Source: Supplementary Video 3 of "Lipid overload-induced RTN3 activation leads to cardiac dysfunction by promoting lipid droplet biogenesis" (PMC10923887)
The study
The authors study lipid storage in heart muscle cells under lipid overload, using mice on a high-fat diet and cultured primary neonatal rat ventricular cardiomyocytes. They raise or lower the level of RTN3 (reticulon 3), a membrane protein of the endoplasmic reticulum, and look at lipid droplets.

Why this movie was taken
It is the knockdown condition of a set of three live-cell series (control virus, RTN3 overexpression, RTN3 knockdown). The rat cardiomyocytes were infected with an adenovirus carrying a short hairpin RNA against RTN3 (Ad sh-RTN3), and lipid droplets were labelled with the dye Bodipy 493/503, shown here in grey (brighter means more dye signal). The cells were then given 500 µM palmitate, a long-chain fatty acid, for 12 h. Single panel, confocal laser-scanning microscope, one image every 1 h, 13 frames; no clock is printed. Scale bar 10 µm.

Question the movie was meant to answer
What happens to the number, size and position of lipid droplets over 12 h of palmitate in a cardiomyocyte with RTN3 knocked down?

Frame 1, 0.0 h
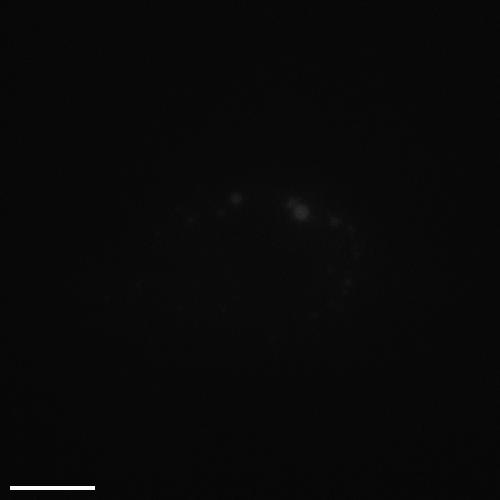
A heart muscle cell takes up fatty acids mainly to burn them in mitochondria, and it parks the surplus as triglyceride. Enzymes in the endoplasmic reticulum (ER) join fatty acids to glycerol, the neutral lipid collects between the two membrane leaflets, and a droplet buds into the cytosol, where it can grow, fuse or be broken down by lipases and lipophagy. Palmitate strains this system because, being saturated, it tends to make few droplets on its own (in rat insulin-producing cells, PMC4766664) and to stress ER membranes. RTN3 belongs to a family that curves ER tubules, and its long form is a receptor for ER-phagy of tubules (PMC5517149), so losing it could alter where droplets form, how large they grow or how fast they are cleared. The movie tests which.

At the start the cell stores little neutral lipid. Bodipy marks one droplet nearly 2 µm across with a smaller neighbour touching it, another of just over 1 µm, and a scatter of barely visible specks. These lie in a loose arc around a droplet-free area roughly 15 µm wide, probably the nucleus, which would make the store perinuclear. No nuclear marker was used, but faint diffuse dye in the cytoplasm outlines a rounded cell body, only about 1.4 times longer than wide. The few larger droplets presumably predate the palmitate load and may predate the knockdown, so they do not show whether new droplets can still form.

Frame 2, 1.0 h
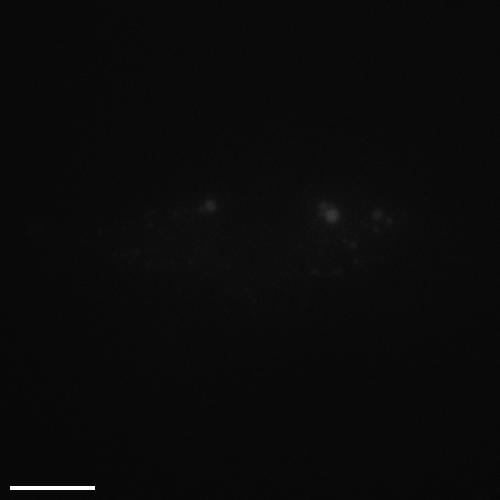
The cell has elongated in this first hour and shows more stained lipid, mostly as small droplets. The faint cytoplasmic outline has gone from nearly round to about 1.8 times longer than wide, and the distance from the main pair to the single droplet has nearly doubled, from about 8 to 14 µm. The droplets have therefore probably been carried along as the cell body spread; motor transport or beating could contribute, and hourly images cannot separate them.

The largest droplet is still a little under 2 µm across and keeps its smaller neighbour in the same orientation, so neither fusion nor clear growth is visible. The distinct small droplets, however, have risen from about 16 to 25, and one of just over 1 µm beyond the pair is clearer than anything there before. Summed droplet signal is up by about half. Early palmitate storage in new or filling droplets would do this, but both main droplets also brightened without widening, so slow dye loading or a focus change may account for part of it. The control-virus cell brightens by about 60% in the same hour, so this early gain is not a knockdown effect.

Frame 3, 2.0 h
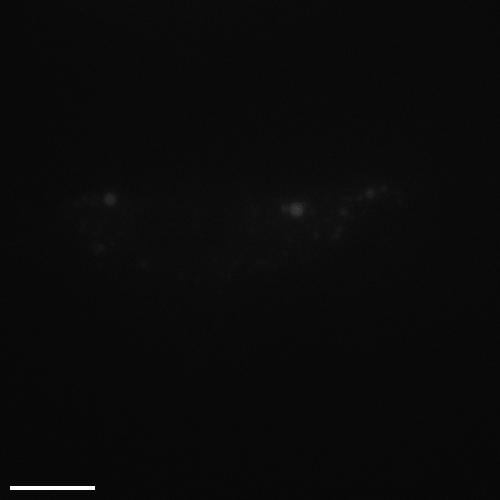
The cell is still lengthening and spreading its existing droplets apart rather than adding to its lipid store. The gap between the main pair and the single droplet has widened again, from about 14 to 22 µm, if the single droplet is the same one. The fainter droplets beyond the pair have also spread into a slanting row. The faint cytoplasm stays continuous from one group to the other, so this is one cell, now more than twice as long as wide. It lengthened by only about 5 µm while the gap grew by 8, and the single droplet now lies nearer its end of the cell, so stretching alone is not enough. Motors pulling droplets along microtubules or actin probably add to it; in human cardiomyocytes a myosin, MYH10, links droplets to actin for transport (PMC10344779). A 22 µm gap is too wide to be nucleus alone, but a central nucleus with droplets displaced toward both ends remains possible.

The largest droplet remains just under 2 µm, and its small partner has swung around it at about the same spacing, so they appear tethered but unfused. Total droplet signal is unchanged over the hour. Any palmitate entering is probably being oxidised, built into membrane lipids or held in droplets too small to resolve.

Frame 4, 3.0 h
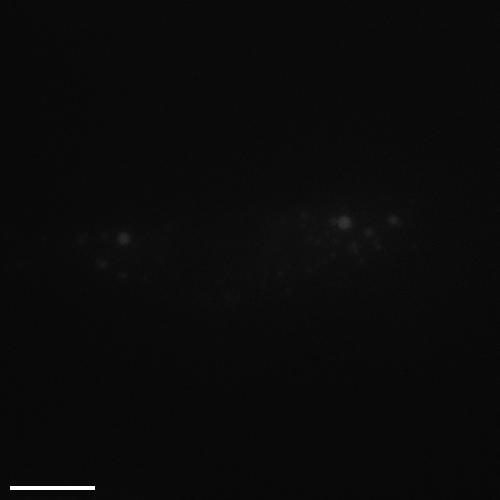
The cell now holds its lipid in two clusters, and small droplets are becoming easier to resolve in both. About half a dozen or more faint droplets surround the main pair, and three or four sit beside the single droplet. This could be a sign of palmitate-driven storage, with new droplets budding from the ER or existing ones filling past the detection limit. The gain is slight, though: total droplet signal has not risen over this hour, so regrouping or a focus change could produce it.

The gap between clusters has widened again, from about 22 to 26 µm, in a cell body that lengthened by only 2–3 µm. The outermost droplet beyond the pair now lies only about 6 µm from it, compared with 9 µm before. Uniform stretching would not draw these together; droplets gathering toward opposite ends of one cell fits better. The largest droplet remains just under 2 µm and its partner stays beside it unfused, so knockdown has so far produced neither enlargement nor obvious clearance.

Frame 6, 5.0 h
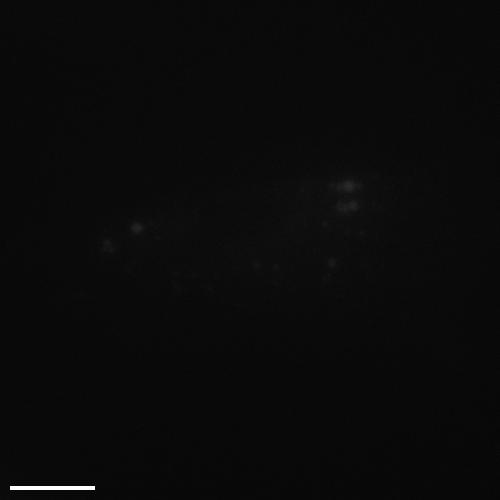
The cell is regrouping its droplets while the stained store declines slightly. At 4 h several small droplets lined the wider end of the cell; by 5 h a second tight group of at least two lies only about 2.4 µm from the largest droplet, which now has faint droplets on both sides, and smaller droplets at the opposite end have also drawn together into a patch. Droplets this close could be tethered or exchanging lipid, but they remain separately resolved, so fusion is not shown. Cytoskeletal motors or cytoplasmic shifts could bring them together.

The two clusters have stopped separating, staying about 25–26 µm apart, as the cell body shortened slightly. Faint droplets now lie along one side between them, which fits one continuous cell with droplets skirting an organelle-filled or nuclear region.

The small droplets seen at 3 h persist at about the same number, roughly 30, so they have not been cleared. Both main droplets are dimmer, and the largest also looks narrower, about 1.3 µm at half height against 1.4 µm at 3 h; total droplet signal is down by about a fifth. Lipolysis or lipophagy could cause this, but because both faded together, focus or bleaching could too. Palmitate has not added to the store since the first hour.

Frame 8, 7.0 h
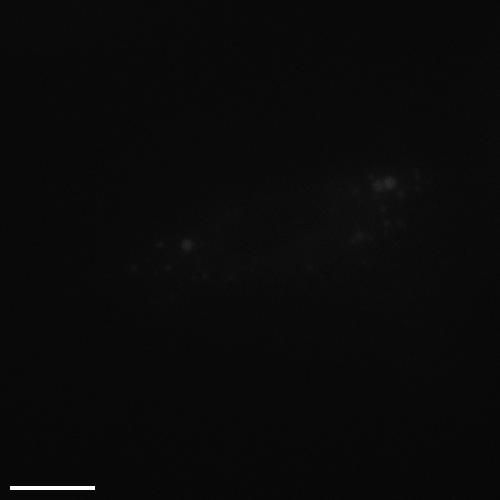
The cell is carrying its two lipid clusters along together and bringing droplets closer to its largest one, with no gain in storage. Both clusters travelled about 5–6 µm in roughly the same direction, the single-droplet end mostly in the first hour, while the cell body as a whole shifted by about 3 µm. The gap shortened to about 22 µm and returned to 25 µm. This uneven timing is hard to explain by stage drift alone and suits droplets moving within a cell that is itself shifting.

The two tight groups seen at 5 h have become a close pair, with centres about 1.3 µm apart, beside scattered specks. The less bright member is uneven in shape and so is probably still several droplets rather than a merged product, and the largest droplet is not brighter.

Faint droplets became fewer at 6 h and recovered by 7 h to about the number seen at 5 h, now more around both ends and sparser along the side between them. Redistribution or focus can explain that, and total droplet signal fell by another 5–8%. Between 5 and 7 h palmitate has therefore produced no rise in small droplets.

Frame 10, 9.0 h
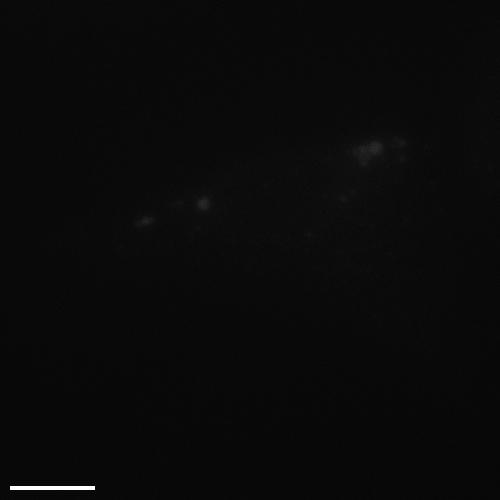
The cell is gathering its small droplets into compact groups while its store stays low but stops declining. At 8 h a row of faint droplets trailed outward from the single droplet; by 9 h an elongated, brighter body about 2 µm long lies roughly 7 µm beyond it, with few specks left nearby. Several small droplets likewise crowd against the largest one. Motor transport or tethering could concentrate them this way. Fusion or local filling remains possible for the elongated body, but its uneven shape fits unmerged droplets better.

Both ends shifted again, mostly after 8 h, and the gap closed from about 25 to 21 µm. The cell body is about as long at 9 h as at 7 h, so the droplets have moved inward within it rather than being drawn together by shortening. Meanwhile its wider end is spreading out to a second corner, which makes the cell more triangular. The largest droplet remains just under 2 µm. Moderately bright scattered specks are fewer, yet total droplet signal is up by roughly 10–20%, so regrouping explains their loss better than lipolysis or lipophagy does.

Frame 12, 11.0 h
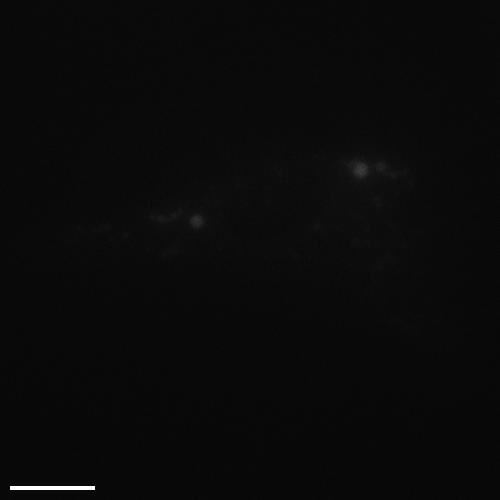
The cell is loosening the compact groups it had formed, and its stained store is now rising. The elongated body beyond the single droplet is replaced by a short string of small droplets that now starts about 2 µm from it. If this is the same lipid, it was a cluster of unmerged droplets that has since moved inward, probably by cytoskeletal transport.

The small droplets crowding the largest one at 9 h thin out by 10 h and are mostly gone by 11 h, leaving it rounder and clearly brighter, though hardly wider. It may have absorbed them, but that alone would only move lipid around, and the whole cluster gained about a third in signal. The single droplet at the other end brightened as well, and very faint specks now extend beyond both ends. Palmitate-driven filling would fit a rise in all of these; better focus or more dye could also produce it, although the background did not brighten. Summed over the cell, droplet signal is up by about 30% since 9 h, the first clear gain since the first hour.

Both ends shifted together by about 1 µm, then back by roughly 3–4.5 µm, staying 20–22 µm apart, and the cell outline moved with them, so cell movement or drift carried them.

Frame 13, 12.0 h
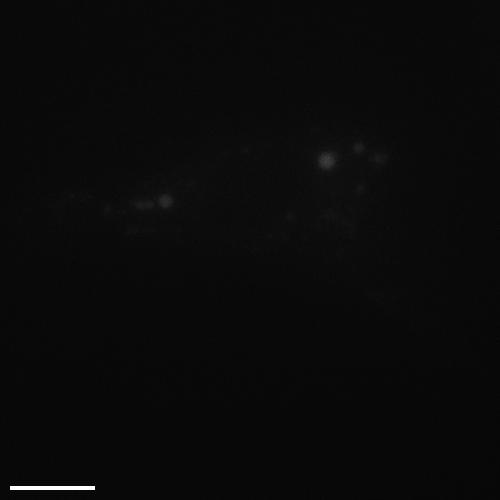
The cell ends 12 h of palmitate with a store that is still small but at its highest level of the series. Both ends and the faint droplet between them moved roughly 3.5–4.5 µm the same way while the gap stayed near 20 µm, so the cell or the field shifted as a whole. Within that shift, the largest droplet separated from its small neighbour, from about 2.5 to 4 µm, so these two are not firmly tethered.

The faint strings at both ends have become more compact: a short two-lobed body now lies close beside the single droplet, and a rounder one lies beyond the neighbour. Clustering, early merging or sharper focus could each explain this. The largest droplet is about 2 µm across, close to its starting size although it had looked narrower around 4–5 h, and total droplet signal rose by about another 10% in this hour.

This knockdown cell thus kept a few small, mobile droplets without lasting enlargement of the largest. Its summed droplet signal is about twice that at 0 h and about 30% above 1 h, so it is not refusing all storage; some of that rise may be dye loading or focus. A store of small droplets would fit RTN3 supporting droplet growth, but it was already small at 0 h, and low uptake, oxidation or turnover could do the same.

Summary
A cardiomyocyte burns most fatty acid in its mitochondria and esterifies the surplus in the ER, where triglyceride buds into droplets that can grow, exchange lipid or be broken down. In this RTN3-knockdown cell the store stayed small, and position changed more than size. At 0 h one droplet just under 2 µm across, a smaller one and faint specks formed a loose arc in a rounded cell. If these were the same two main droplets throughout, their separation rose from about 8 µm at 0 h to 22 µm at 2 h and 26 µm at 3 h, as the cell became more than twice as long as wide, then fell to about 20 µm by 12 h. Summed droplet signal rose by half in the first hour, slipped by a quarter until 7 h and then recovered, to end about twice the 0 h and 1.3 times the 1 h value. Small droplets gathered beside both main droplets by 9 h and had partly loosened by 11 h. No fusion was resolved. At 12 h the largest droplet was about 2 µm across.

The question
Number: distinct small droplets rose in the first hour (about 16 to 25) and then stayed near 23–35. Size: the largest looked narrower around 4–5 h and regained its starting width by 12 h; the second main droplet ended slightly wider and brighter. Position: an arc became two groups toward opposite ends of one cell, around a droplet-poor centre that is probably the nucleus. In the companion series, the control-virus cell already had about four times the droplet signal at 0 h and gained by the same factor (about 2 from 0 h, 1.3 from 1 h). The RTN3-overexpressing cell also roughly doubled, mostly after 1 h; two touching droplets became one larger droplet by 2 h, and its largest droplets exceeded 3 µm. The knockdown cell therefore stands out by a low store and few large droplets, not by a smaller fractional gain. With one cell per condition, and imaging gain and focus not documented, this does not prove that RTN3 loss limited storage.

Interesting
First, small droplets crowded the largest one at 9 h, but few remained by 11 h, when it was brighter. This could mean transient tethering or lipid transfer, but the whole neighbourhood gained signal, so redistribution is not the full story. I am confident of the regrouping, not of its mechanism. Imaging every few seconds in three dimensions, with photobleaching of a fluorescent fatty acid in one droplet, would test for transfer.

Second, the two groups separated faster than the cell lengthened in the first 3 h and then partly returned. This suggests transport within the cell on top of spreading; in human cardiomyocytes MYH10 links droplets to actin (PMC10344779), and microtubule motors are the other candidate. I am fairly sure of the spacing, less sure of droplet identity. Membrane, nuclear and tubulin markers, with nocodazole or a myosin inhibitor and a palmitate-free control, would separate these.

Third, lower RTN3 may leave less lipid by raising its use rather than by blocking droplet growth: in liver, RTN3 excess restrains AMPK and promotes fat storage, and its loss relieves it (PMC10013133). Whether this holds in heart cells is a guess here. Calibrated z-stacks and labelled-palmitate tracing into triglyceride and oxidation products would show whether lipid was stored or burned.

